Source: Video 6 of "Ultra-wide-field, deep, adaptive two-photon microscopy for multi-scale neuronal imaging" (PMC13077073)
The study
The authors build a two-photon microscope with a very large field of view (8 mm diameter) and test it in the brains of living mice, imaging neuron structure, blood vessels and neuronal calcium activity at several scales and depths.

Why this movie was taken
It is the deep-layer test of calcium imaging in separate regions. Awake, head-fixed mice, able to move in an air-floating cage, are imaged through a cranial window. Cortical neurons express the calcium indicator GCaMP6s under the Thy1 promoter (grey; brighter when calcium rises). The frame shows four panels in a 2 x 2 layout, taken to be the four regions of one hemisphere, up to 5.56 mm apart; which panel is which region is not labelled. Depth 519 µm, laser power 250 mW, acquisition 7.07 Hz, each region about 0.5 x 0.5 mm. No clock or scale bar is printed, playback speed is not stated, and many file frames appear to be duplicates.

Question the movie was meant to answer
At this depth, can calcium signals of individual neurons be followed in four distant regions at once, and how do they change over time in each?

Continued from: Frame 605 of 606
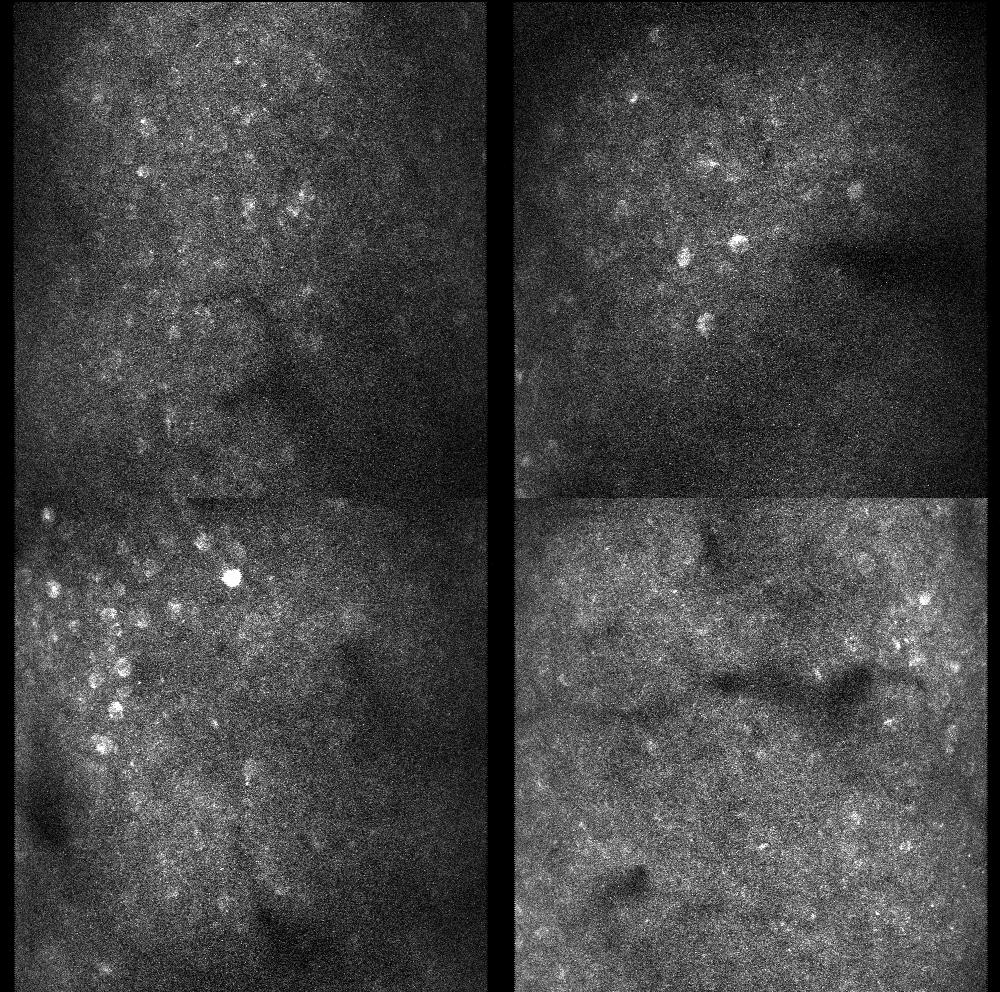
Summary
Spikes in Thy1-labelled cortical neurons admit calcium, which GCaMP6s turns into slow brightening that fades as calcium is cleared. Different neurons took turns being bright. An upper-right group and a lower-left foursome appeared together many times, first near frames 15 to 21, then for example at 105, 121, 143, 161, 237, 327 and 373. Upper-left and lower-right changed in the same steps, less conspicuously. Up to frame 400 the dominant pattern of change is shared by all four regions (correlation 0.98 between upper-right and lower-left, 0.72 to 0.89 for the others). Because fine vessel outlines and background texture change with it, small axial movement of the brain probably explains much of it, with firing on top. Neuropil, the mesh of dendrites and axons, repeatedly rose by about a quarter in all four regions.

From 409 to 417 somata brightened in every region. The brain then moved near frames 441 to 460, and again at 559 to 580, reaching much the same displaced depth both times. It recovered gradually, and familiar cells were back at 529 and largely at 605. Times are frame numbers because the real time between frames is unknown.

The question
Partly. Individual somata are resolved in all four regions at this depth, many as rings with dark nuclei. Some can be followed: an upper lower-left soma is a ring at frames 1 and 297 and intensely bright in the same place at 373 and 605. It was much dimmer at 121, when the shared group was also in view, so a real calcium rise is likely. Lower-right neurons brightened in shifting, scattered sequences, and upper-left in smaller rotating groups.

Continuous tracking is not shown. The set of visible cells switches in all regions at once, faster than GCaMP6s should fade at the stated rate, so time has been skipped, or depth changes, or both. Apparent correlations between regions cannot be taken as neuronal without depth correction, and timing cannot be measured without a clock.

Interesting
First, upper-right and lower-left neurons repeatedly appear together. This could mean shared thalamic, arousal-related or corticocortical input, but confidence is low, because the other regions switch too and axial movement would reveal all these groups at once. In other work, correcting axial movement substantially changed the apparent link between synaptic calcium and running (PMC7318612). Record a short depth stack or a calcium-insensitive red marker with each frame, then correlate corrected traces with running and pupil size.

Second, the lower-left foursome recurs (for example frames 121, 197, 529), perhaps as a local ensemble. Recurrence in the same places is clear, but its members rise with the pattern shared by all regions, so coordinated firing is uncertain. Test co-activity in repeated volumes against shuffled traces, then photostimulate one member.

Third, neuropil rises together in all four regions (near frames 77, 119, 173, 193 and 289), often when the upper-right has few bright somata. Widespread arousal-related input to dendrites and axons is plausible. Confidence is moderate to low, because the fractions are similar everywhere and vessel shadows brighten too, as a change in excitation or depth would give. Monitor laser power and a red marker, and compare soma-targeted with axon-targeted GCaMP.

